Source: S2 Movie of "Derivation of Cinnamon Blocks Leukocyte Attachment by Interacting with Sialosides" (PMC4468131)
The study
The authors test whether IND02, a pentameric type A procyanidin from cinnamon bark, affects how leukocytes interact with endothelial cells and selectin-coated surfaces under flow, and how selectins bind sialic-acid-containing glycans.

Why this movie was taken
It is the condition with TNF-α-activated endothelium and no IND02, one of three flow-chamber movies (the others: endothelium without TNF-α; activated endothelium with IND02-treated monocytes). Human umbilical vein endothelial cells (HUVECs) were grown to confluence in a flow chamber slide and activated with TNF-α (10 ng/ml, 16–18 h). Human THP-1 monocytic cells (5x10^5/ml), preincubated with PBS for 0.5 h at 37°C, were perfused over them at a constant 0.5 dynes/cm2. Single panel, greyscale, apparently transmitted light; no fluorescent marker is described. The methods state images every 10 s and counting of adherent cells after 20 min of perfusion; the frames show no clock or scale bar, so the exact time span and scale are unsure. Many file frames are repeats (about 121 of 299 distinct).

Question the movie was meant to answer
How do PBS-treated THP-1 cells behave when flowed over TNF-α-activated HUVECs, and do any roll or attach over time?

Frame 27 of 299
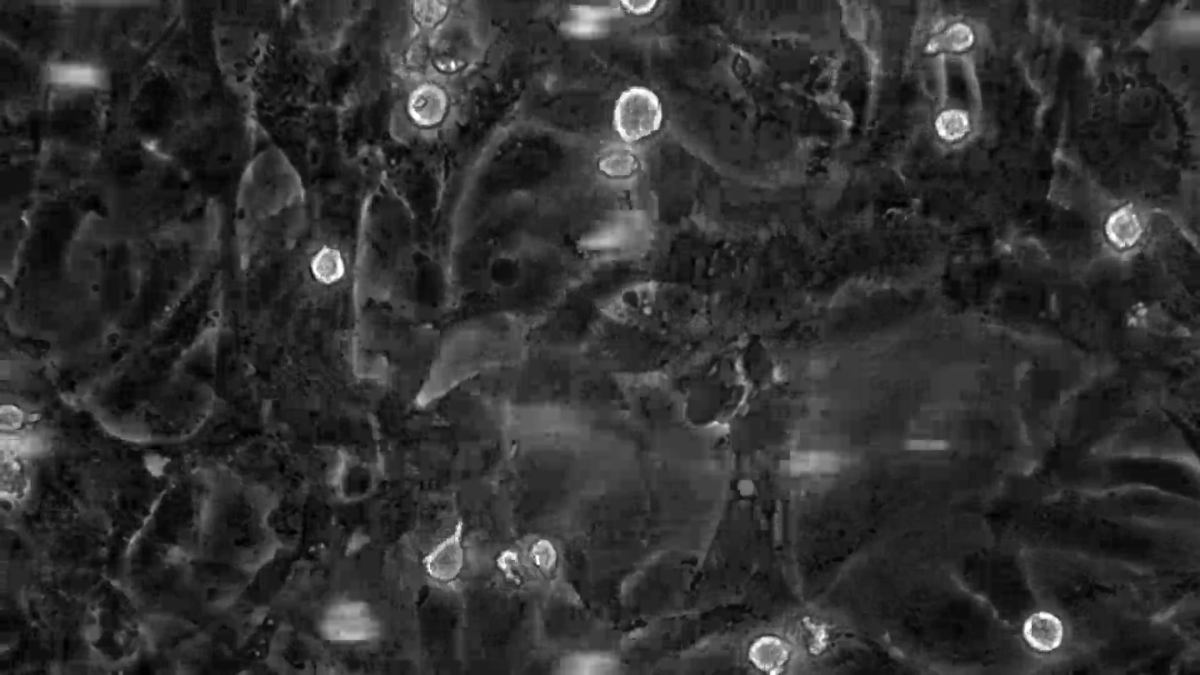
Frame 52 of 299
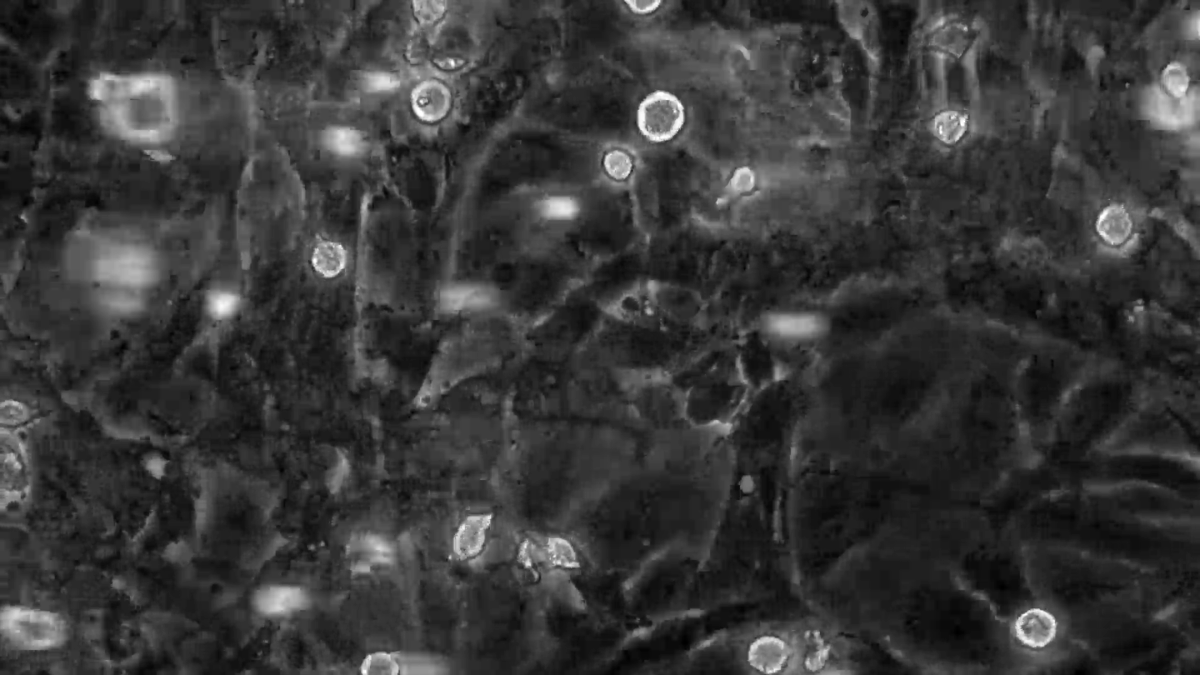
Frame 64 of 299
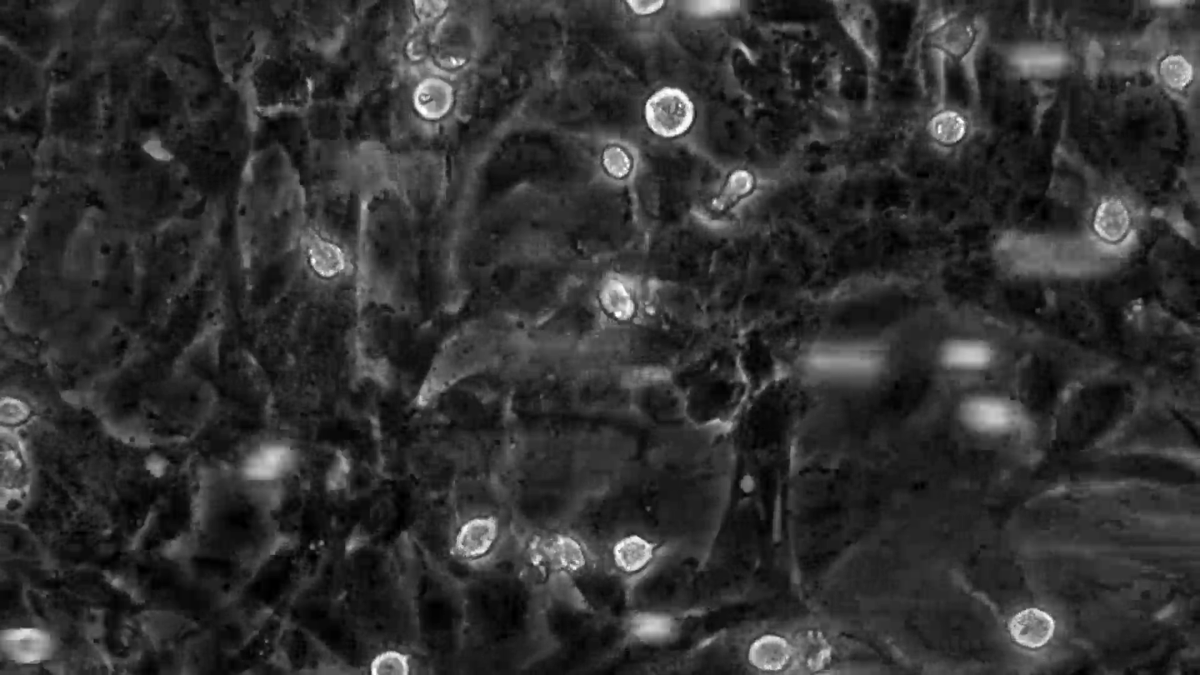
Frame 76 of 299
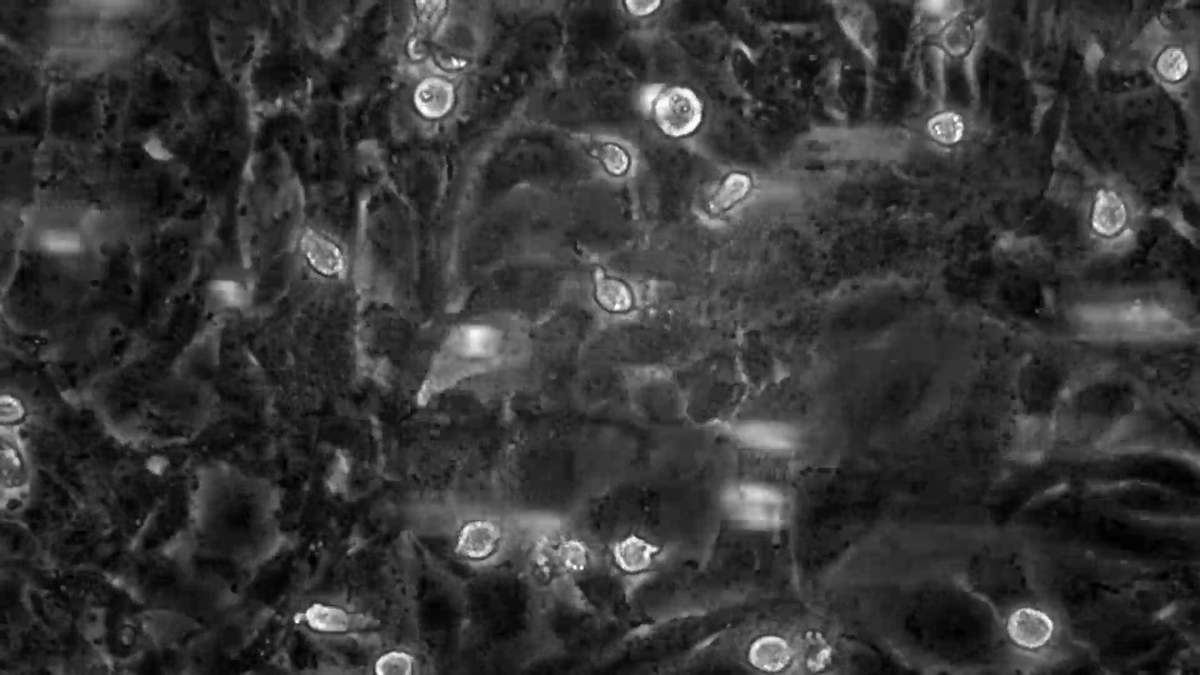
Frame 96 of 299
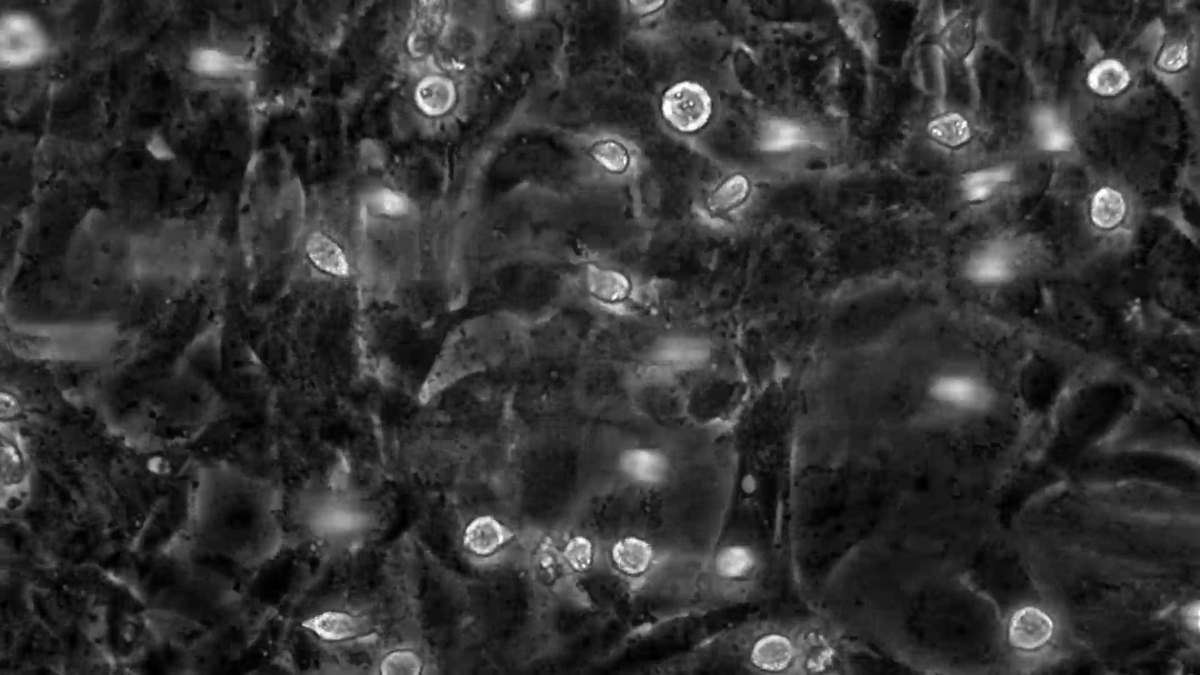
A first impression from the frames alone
A large monocyte glides one way for most of the movie without ever polarizing. Seen: after frame 27 this cell keeps moving the same way as the newcomers' hops. By eye it covers about two of its own diameters by frame 297, in small steps with no clear reversal, while HUVEC borders nearby hold their place. It stays round and bright-rimmed, with no lasting front or tail, whereas most neighbours polarize. An earlier note said it nearly stopped, but the contact sheets suggest slow travel throughout. Knowledge: selectin rolling is normally far faster, and crawling leukocytes usually polarize. Inference: this may be very slow rolling or slipping under drag on many bonds, amoeboid movement without a visible front, or transport by the HUVEC membrane beneath. Its size may mean a cell near division, a polyploid cell or a tight doublet, which would also feel more drag.

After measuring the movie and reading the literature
A large round monocyte creeps slowly one way
One unusually large monocyte, caught on an inflamed vessel-cell sheet, crept about two of its own widths in one main direction over roughly 18 minutes while staying almost round, slowing until it nearly stopped; how it moved could not be settled.

When a monocyte is caught by inflamed endothelium it normally tethers, rolls, arrests and then spreads or crawls. The first reader noticed one very large THP-1 cell that stayed round and kept gliding.

The movement is real, in 1 cell of 1 movie. The cell hops about 35 px rightward on arrival, then over 110 distinct images (about 18 min at the stated interval) moves another 103 px right and 32 px up, about two of its diameters; 90 of 109 steps go right and 6 left. Endothelium beside it moved under 1 px in x but about 12 px up, so the rightward travel is over the sheet and a third of the upward part is not its own. It slowed from 2.7 to below 1 px per image, hovered there with a small rise at f177-227, and almost ceased after f256. The outline stayed close to circular, becoming lumpy late with a spread neighbour in contact.

How it moved remains open. The interior keeps close to its place in the outline over short windows, but a simulated rolling sphere with granules throughout gives shifts nearly as small, and over longer travel the pattern is lost much as rolling would lose it. One early granule moves as an underside point would; a second does not follow. I therefore withdraw the claim that rolling is excluded. Slip under drag, slow rolling and crawling with a hidden front all survive; I favour adhesive creep to arrest, at about even odds, because speed falls from arrival and the cell keeps the direction of its arrival hop. Flow direction and the bonds are inferred.

The cell is not alone. In a cleaned list, 16 of 32 tracks in this movie moved more than 5 px right and 7 left; in the IND02 movie 17 of 26 and 6. Two smaller objects travelled almost as far, and one was as fast. Size did not predict speed in either movie. Many ordinary cells are near-round. So the neighbours are less polarized, and this cell less exceptional, than first thought.

In the passages and figures examined, the source paper counts adherent cells and reports no single-cell motion. Its Fig 1b shows other large round cells. The nearest known result is B cells moving down flow on VCAM-1 as if passively propelled (related), and a THP-1 tether model predicts slowing as tethers accumulate. What is left as new is a single example on HUVECs. A pause in flow would decide: creep should stop at once, crawling should not.

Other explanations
1. Active amoeboid crawling without a visible front (about 30%). For: oblique path, speed rise at f177-227, lumpy outline late, neighbours moving both ways. Against: round rim, speed falls from arrival. A thin lamella underneath cannot be excluded.

2. True slow rolling without slip (about 15%). For: at f63-90 one granule moves about 19 px left in the cell frame while the cell advances about 16 px; interior similarity falls with travel as in a rolled sphere. Against: a second granule moves only about 5 px left in that interval; by eye a ringed granule seems to stay upper left from f88 to f197, but automatic tracking did not confirm this.

3. Carried by the HUVEC membrane (about 3%). Against: sheet beside it moves -0.6 px x against +103 px. A textureless apical patch is not excluded.

4. Drift, splice or replacement (<2%). Against: checks.

Size: polyploid or pre-mitotic THP-1 cell plausible; doublet unlikely because the outline is circular; neither tested. No division is seen.

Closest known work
Nearest: PMC5741619 (opened, passages). Marginal zone B cells under high VCAM-1 or high flow move down the flow 'as if being passively propelled by shear force'. Same: slow downstream motion of adherent cells. Differs: mouse B cells, coated surfaces, higher shear (3 and 8 dyn/cm2). Left as new: only a single large, round THP-1 example on TNF-alpha-activated HUVECs.

PMC3656870 (opened, passages): THP-1 on VCAM-1 form viscous membrane tethers; its model predicts slowing as tethers accumulate. Differs: AFM, no movie of creep.

PMC6527389 (opened, passages): CD4 T cells go downstream on VCAM-1 only, and on HUVECs when LFA-1 is blocked. Differs: migrating T cells.

PMC10651737 (review, opened, passages): downstream migration with VLA-4/VCAM-1; neutrophils and a leukemic line go downstream on ICAM-1; no work yet shows monocytes going upstream on endothelium.

PMC4928115, PMC8230032 (search results only): neutrophil tethers and slings.

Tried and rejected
Withdrawn: the claim that the interior excludes rolling. Synthetic controls showed the test cannot tell. The earlier expected turn of about 128 degrees is only arithmetic and was not tested by a followed granule.

Trackers: one run returned nothing, one locked beside the cell; the third stayed centred by eye. The automatic granule tracker snagged on the rim and later apparently switched granules near f108; only its f63-90 back-track is used. Many interior windows before f88 and after f197 matched poorly (r 0.24-0.5) and are not used; in some that matched better (f58-68, f246-266) the interior looked fixed to the sheet and not to the cell, against sliding, though travel after f246 was tiny.

First track counts (24 right and 5 left of 36) included duplicates and HUVEC features; replaced by a check. Size fits in checks missed the big cell's diameter; a check ranks it largest (40 px by its ring), so its size-speed result replaces them. Drift, splice and replacement were tested and rejected.

